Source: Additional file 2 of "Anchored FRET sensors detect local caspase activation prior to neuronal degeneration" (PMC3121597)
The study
The authors build FRET sensors for different caspases, fuse them to the microtubule-binding protein tau so that they diffuse little, and image them in live cells given different toxic stimuli.

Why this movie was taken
It follows the caspase-6 sensor in differentiated human neuroblastoma SH-SY5Y cells treated with staurosporine, an inducer of apoptosis (10 µM in the matching figure). The sensor is ECFP and EYFP joined by a spacer with two VEID sites; cutting the spacer lowers FRET. Single panel, confocal, pseudo-coloured FRET/CFP ratio. No colour key or clock is printed; the red field outside the cells is probably background rather than signal, and scattered specks there are probably ratio noise. Cell bodies and neurites are the regions measured in the paper. One frame every 5 min, 43 frames (about 3.5 h); the time of the first frame after drug addition is not stated. No scale bar.

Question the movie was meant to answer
Does the FRET ratio change in the cell bodies and neurites after staurosporine, and if so when and where?

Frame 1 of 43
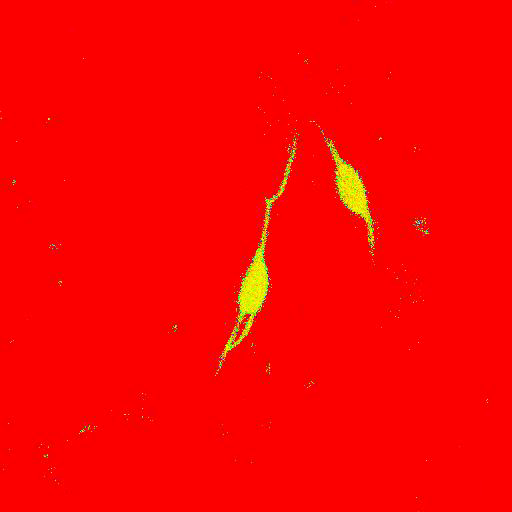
Two differentiated SH-SY5Y neuroblastoma cells carry the caspase-6 sensor, each with a spindle-shaped body and neurites leaving opposite poles. One cell has a long, kinked neurite at one end and, at the other, two thin strands that rejoin into a single process. Tau holds the sensor on microtubules, which run through soma and neurites, so a local ratio change should stay close to where the sensor is cut.

In the intact sensor, ECFP passes energy to EYFP. Caspase-6 is made as an inactive zymogen; once active, it can cut the VEID spacer, separate the fluorophores and lower the FRET/CFP ratio. Staurosporine inhibits many kinases and, in other cells, triggers mitochondrial cytochrome c release, then caspase-9, caspase-3 and often caspase-6. Caspase-3 and -7 also cut VEID: staurosporine-treated fibroblasts lacking caspase-6 still cleave a VEID peptide, after 4 h as much as wild-type cells (PMC3226564). A drop would therefore report VEID-cleaving activity rather than caspase-6 alone.

For now both cells look structurally intact, with smooth, unblebbed bodies and continuous neurites. The ratio is nearly even within and between the bodies and similar along the neurites; scatter at edges and thin tips is probably weak-signal noise. This fits largely uncut sensor before execution, but without a colour key or a pre-drug frame, some early cleavage cannot be excluded.

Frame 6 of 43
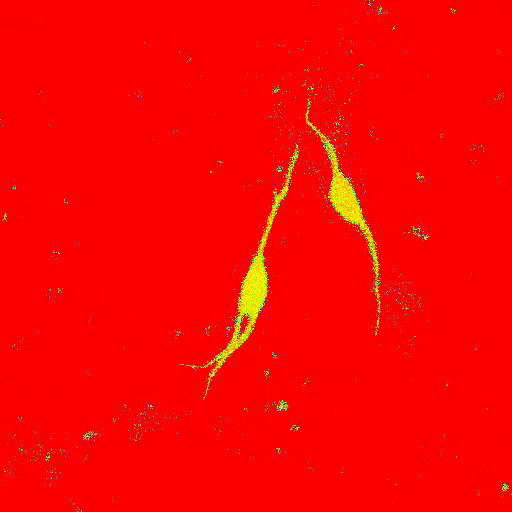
The VEID sensor still gives no clear, local drop in ratio: over these 25 minutes, bodies and neurites stay close to each other. A faint warmer tint in the right-hand cell and some neurites is too small to read without a colour key. Most of the sensor is probably still uncut, or cleavage is below what this display resolves.

The cells' shape changes first. The long neurite's kink straightens progressively, leaving a small spur at the bend. The other cell's two neurites can be followed steadily farther, and a side branch becomes traceable from the rejoined process. Neither body blebs.

Staurosporine is known to promote neurite-like processes in neuroblastoma cells, and inhibiting kinases that sustain actomyosin tension could let microtubules straighten or extend them. That is my guess here. Because faint specks also increase across the field, some of the apparent growth may be existing thin neurites rising above the detection threshold; the straightening is harder to explain that way.

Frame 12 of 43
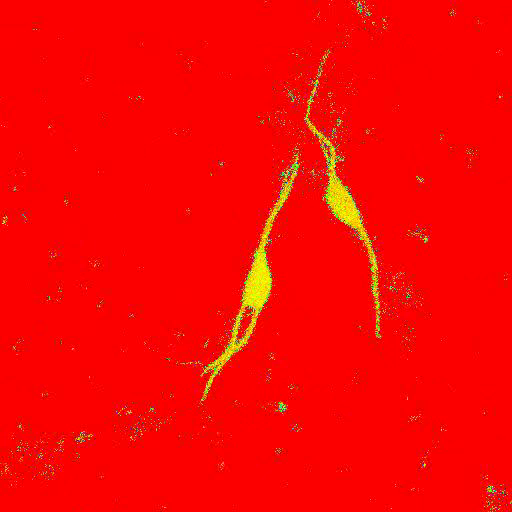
The VEID sensor still shows no clear loss of FRET: bodies and neurites keep similar ratios, and a slightly warmer tint in the neurites is too small to interpret. Any VEID cleavage remains below what this display resolves, while the microtubule-filled processes keep remodelling.

The right-hand cell's upper neurite becomes traceable beyond its bend by nearly a body length, mostly during the first 20 minutes, and its base opens into two strands. In the other cell, the spur disappears, the upper neurite ends in a broader, frayed tip, and the soma shifts slightly toward it as the gap between the opposite strands lengthens. That cell's thin side branch arches sideways around 35–40 minutes and then straightens, faint but still traceable about as far as before, while a short second stub pushes out beside its base.

The bending, the new stub and the soma shift need real mechanical change: microtubules may be advancing or bundling in some processes, with reduced actomyosin tension a probable contributor. The added length is less certain, because faint specks in cell-free areas also increase across the interval, and tau sensor entering pre-existing thin processes could mimic growth. Neither body blebs or collapses.

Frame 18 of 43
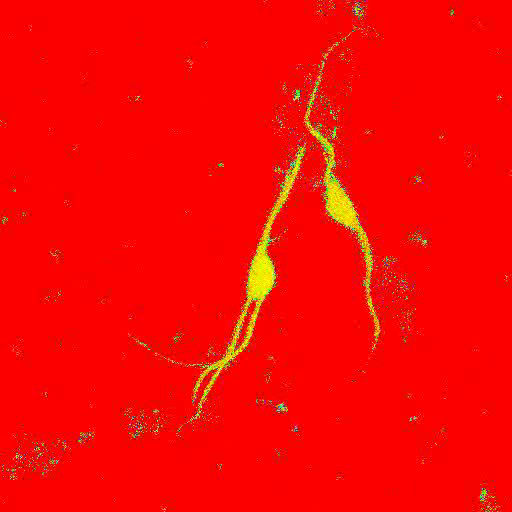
The VEID sensor still reports no clear FRET loss about 85 minutes into the movie, while both cells keep lengthening their microtubule-filled processes. Somata and neurites stay close in ratio, so any cleavage remains below what this display resolves.

The right-hand cell's upper neurite gains a thin, bent distal segment early in the interval; its lower neurite turns wavy and later sends a faint tip past its old end. In the other cell, the short stub grows into a second prong beside the terminal process, the frayed upper tip tapers, and the soma becomes shorter and moves farther toward that neurite, stretching the paired strands. A faint sprout also appears at the base of its upper neurite.

That cell's side branch becomes traceable much farther, as one long, smooth curve, within about 15 minutes. Either microtubules advance into it quickly, or a branch already there rises above the detection threshold as faint specks keep increasing elsewhere. The soma shift, the new prong and the waviness are harder to explain by detection alone and need real mechanical change, perhaps microtubules sliding or buckling as actomyosin tension falls. Neither body blebs.

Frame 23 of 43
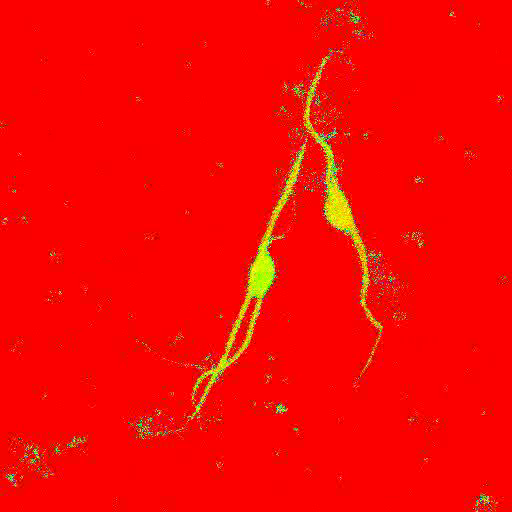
The left-hand cell has probably begun executing apoptosis: between 105 and 110 minutes its whole soma shifts in ratio, well beyond earlier flicker, while its neurites and the neighbouring cell change little. Without a colour key the direction is inferred, but a FRET loss from VEID cutting fits best. The hour and more of stability followed by a jump within one 5-minute step suggests caspase activation that amplifies itself, as is known after cytochrome c release. The soma leads, so protease activity may start there. However, cutting frees ECFP while EYFP stays on tau, and with this kind of sensor an early drop in the cell centre has been attributed partly to freed ECFP diffusing (PMC4883394). The next frames must confirm that the shift persists.

This soma still has no blebs, so cleavage precedes collapse. Shortly before, around 100 minutes, the sprout at the base of its upper neurite becomes traceable as a thin, curved process running alongside that neurite, and by 110 minutes its far part is fading. The other cell, at the same dose, stays near its earlier ratio, so timing is set cell by cell. Its upper neurite abruptly loses its thin distal segment around 100 minutes and the remainder thickens, suggesting retraction, while its lower neurite kinks and extends, so remodelling there does not require detectable VEID cleavage.

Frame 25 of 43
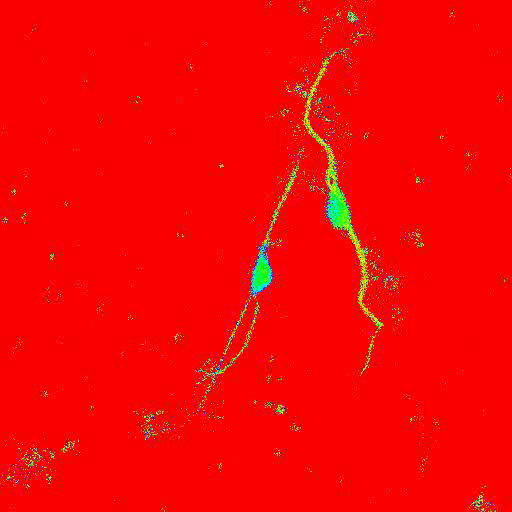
The left-hand cell is now executing apoptosis: its soma's ratio shift persists, deepens sharply by 115 minutes and then nearly levels off, as if cutting pauses or the most accessible VEID sensor is used up. The step seen at 110 minutes was therefore only the onset. Within the five minutes to 115 this soma shrinks by about a third, its neurites thin abruptly, and its side branch, curved sprout and terminal fork largely vanish. Caspases can dismantle the cytoskeleton, and cutting frees ECFP from the tau-bound EYFP (PMC4883394), so real shrinkage and signal falling below threshold probably both contribute.

The right-hand cell follows, its soma shifting slightly at 115 minutes and strongly by 120. The cells decide separately, but only about 5 minutes apart. At 120 minutes the flank of this soma facing the other cell is ahead of the opposite flank, so the change is not uniform even within one body. Its neurites stay thick and shift only slightly, so in both cells the soma leads. Activation may start there, although freed ECFP leaving the neurites and collecting in the soma would exaggerate that order. The body narrows slightly, and neither soma clearly blebs.

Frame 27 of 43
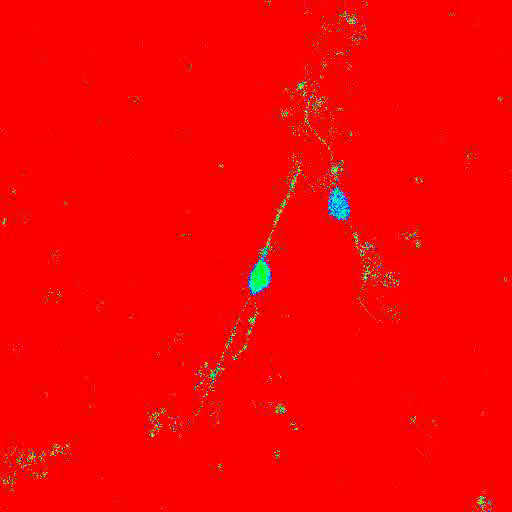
The right-hand cell now completes the same execution sequence as its neighbour: its soma's inferred FRET loss deepens at 125 and 130 minutes, beyond the level where the left-hand soma has plateaued. VEID cutting probably goes further here, although weaker signal in the shrinking body could exaggerate the difference. Its thick neurites collapse to faint threads within one 5-minute step, just after the strong somatic shift, then the soma rounds up and its link to the lower neurite fades.

The threads keep the neurites' old curves, so the contents are probably lost in place rather than reeled in. Microtubule breakdown, with tau and freed fluorophore dispersing, would do this; a falling signal alone could contribute. The threads are too noisy to show whether sensor there was cut locally.

The left-hand soma holds its ratio and rounds further, while its paired strands break into bead-like pieces by 130 minutes, resembling neurite fragmentation known from other degenerating neurons. Its upper neurite survives longer, so dismantling differs between branches.

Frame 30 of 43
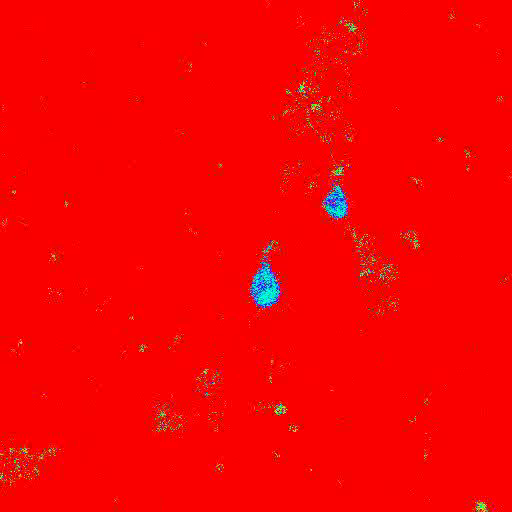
The left-hand cell now finishes the collapse its neighbour completed earlier. Its surviving upper neurite falls from a continuous process to a faint trace between 130 and 135 minutes, leaving a stub by 140, while the paired strands disappear. Microtubule breakdown with loss of tau sensor fits, although falling signal contributes. The lost neurites are too noisy to show local cutting.

In the same step its soma resumes its inferred FRET loss, approaching the neighbour's level by 140–145 minutes, so the earlier plateau was a pause and the difference between the cells was largely timing. Protease may now reach sensor previously protected on microtubules; acidification quenching EYFP could also lower the ratio. From 135 minutes a small patch of still lower ratio also appears inside each soma and persists. Tau keeps the intact sensor out of the nucleus, whereas untethered ECFP–EYFP enters it (PMC4883394), so freed ECFP entering the nucleus is a plausible cause, but no nuclear marker tests this.

The left-hand soma also enlarges by about half into a teardrop and slides about a quarter of its length away from its upper neurite. It may swell, or relax and recoil once its neurites let go; a focus shift is possible. The right-hand soma rounds further and otherwise changes little. Neither clearly blebs.

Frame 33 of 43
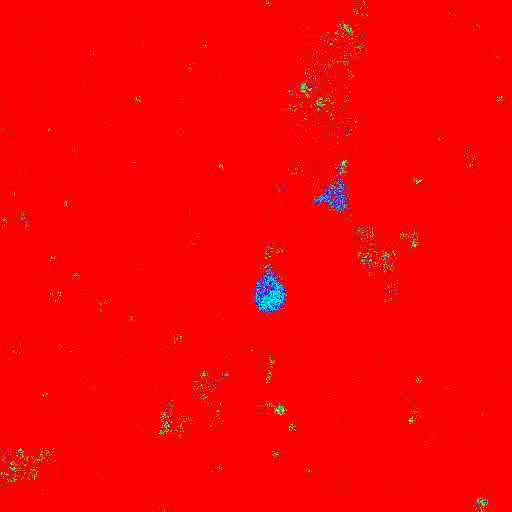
The right-hand cell now enters a late, mechanical phase of death. Its compact soma bulges on one flank at 155 minutes, and by 160 that bulge is a short, finger-like protrusion on a smaller, angular body. This is the first bleb-like event in either cell, well after the somatic FRET loss. In other apoptotic cells, caspase-cut ROCK1 drives blebbing by actomyosin contraction; staurosporine can inhibit such kinases, which might explain the delay. A remnant process or spreading at an adhesion site could look similar.

The same soma's ratio shifts again, mostly between 155 and 160 minutes. Because the signal also becomes grainier, leakage of freed ECFP or EYFP quenching may contribute as well as new VEID cutting; losing free ECFP alone would raise the ratio, so it cannot explain the shift by itself.

The left-hand soma rounds and drifts a little farther from its upper neurite as the connecting stub fades, consistent with lost anchorage. Its low-ratio patch widens within the half nearest the stub, while the opposite end changes less. It does not bleb.

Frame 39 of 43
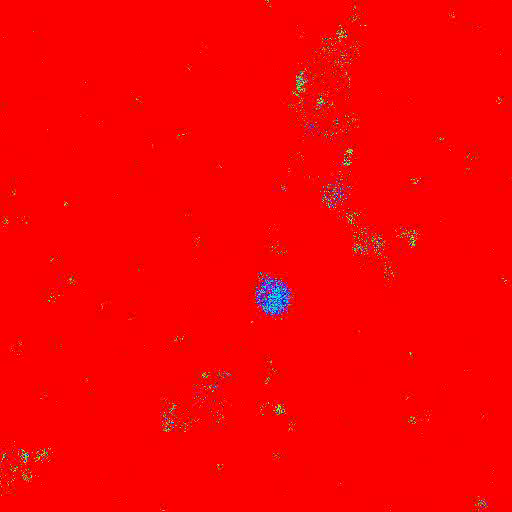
The right-hand cell now loses most of its readable sensor signal, possibly as apoptotic collapse passes into secondary necrosis. Its protrusion persists through 165 and 170 minutes, the tip swelling slightly and keeping a less shifted ratio than the body, whose ratio keeps shifting. By 175 minutes the protrusion is gone and the compact, angular soma has become a rounded, sparse patch. The loss is graded: about a fifth of the soma's readable area goes between 160 and 170 minutes, the largest single drop comes by 175, and about a third remains at 190. A leaky or ruptured membrane would let freed ECFP escape, and VEID cutting alone should lower FRET without erasing the signal, but dispersal, detachment or a focus change is possible and no permeability dye reports rupture. Dynamic blebs usually cycle within minutes, so this longer-lived protrusion may be a stalled bleb or a remnant process.

The left-hand soma stays coherent. Its low-ratio patch deepens while the rest changes less, so the body remains uneven. Between 185 and 190 minutes it loses its teardrop tip, leaving a small nub, rounds and shifts slightly away, as anchorage gives way; the patch then lies toward one side, as if the body has turned. Its increasing graininess could mean slow leakage or EYFP quenching. Faint neurite remnants of both cells change little, so they no longer report cleavage usefully.

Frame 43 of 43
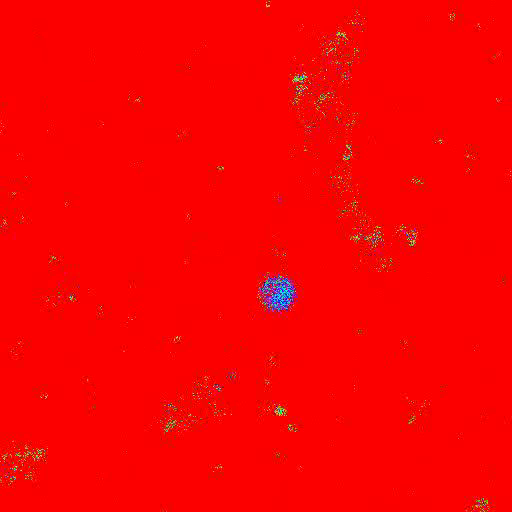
The right-hand cell now loses the last of its soma signal, as expected if a leaky corpse is emptying out. Its sparse patch is still present at 195 minutes, thins sharply at 200 and 205, and by 210 cannot be told from the faint neurite remnants. Freed ECFP should escape quickly through a ruptured membrane. This slower fading may reflect loss of the tau-bound part as the microtubules come apart, though bleaching or the corpse lifting out of focus could contribute. The remnants stay in place, perhaps as adherent debris.

The left-hand soma remains compact and its signal still fills it, so it probably retains much of its sensor fragments: it is apoptotic but not clearly ruptured, although a ratio image does not measure the amount. A small nub persists to 195 minutes, probably its last anchorage. The body then drifts slightly and becomes grainier, without a clear new ratio step; its low-ratio patch persists toward one side.

Overall, both somata show an inferred FRET loss beginning at 110–120 minutes, before or as the neurites collapse. That collapse leaves too little signal to time cleavage in most neurites.

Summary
Tau holds the VEID sensor on microtubules in the somata and neurites of two SH-SY5Y cells, and cutting the spacer should lower FRET. For about 105 minutes both cells keep a nearly even ratio while their neurites straighten, bend, sprout and become traceable farther. Staurosporine may be relaxing actomyosin tension here, though rising detectability contributes. The left-hand soma then shifts in ratio at 110 minutes and deepens by 115. The right-hand soma shifts slightly at 115 and strongly by 120. These steps probably report self-amplifying caspase activation, timed separately in each cell.

Neurites thin or fade from about 115 to 140 minutes, branch by branch, as expected if microtubules break down and tau sensor disperses. The left-hand soma pauses, then shifts further by 140–145 minutes as it swells or relaxes and slides away from its upper neurite; it later rounds up, its signal still filling it at 210. From 135 minutes a patch of still lower ratio appears inside each soma. The right-hand soma shrinks, protrudes by 160 minutes, loses signal in a graded way to a sparse patch by 175 and is lost by 210, possibly through secondary necrosis.

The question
The movie answers this partly. The ratio clearly changes in both somata: frames 23–25 (110–120 minutes) show the onset, and frames 26–33 the further shift. In the right-hand cell's still thick neurites, frame 25 shows only a slight shift while its soma has shifted strongly; the left-hand cell's neurites have already thinned by frame 24. Soon afterwards the neurites carry too little signal to tell whether sensor there was cut. The soma changes first in ratio, but freed ECFP can diffuse while EYFP stays on tau (PMC4883394), so this does not prove that caspase activity starts in the soma, and later neurite cleavage is not measured.

Without a colour key, a FRET loss is inferred. Caspase-3 and -7 also cut VEID (PMC3226564), and EYFP quenching or loss of fluorophore could contribute, especially late. Times count from the first frame, not drug addition, and only two cells are seen, with no untreated or caspase-inhibited control.

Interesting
1. Neurites remodel for over an hour before detectable cleavage. Kinase inhibition may let microtubules extend or slide, independently of caspases; another neuroblastoma line also forms protrusions before staurosporine-induced apoptosis (PMC4883394). I am confident of the straightening and soma shift, less so of new growth, because faint background specks rise in parallel. A membrane dye and labelled microtubules, with vehicle, ROCK inhibitor or caspase inhibitor, would test this.

2. Neurites collapse along their old paths with or soon after the strong somatic shift, and the left-hand cell's upper neurite outlasts its paired strands. Branches may differ in microtubule stability or in how much protease reaches them. The order is clear, the cause is a guess. An uncleavable tau sensor, a membrane marker and taxol would separate signal loss from dismantling.

3. The left-hand soma loses ratio in two steps, and its second step coincides with a low-ratio patch inside the body; a similar patch appears in its neighbour. Sensor protected on microtubules could explain the pause, and freed ECFP entering the nucleus the patch. I am fairly sure of the steps and the patch, but the causes are tentative. A nuclear dye, an uncleavable sensor, a pH reporter and propidium iodide, imaged in z-stacks, would test them and show why only one cell empties.

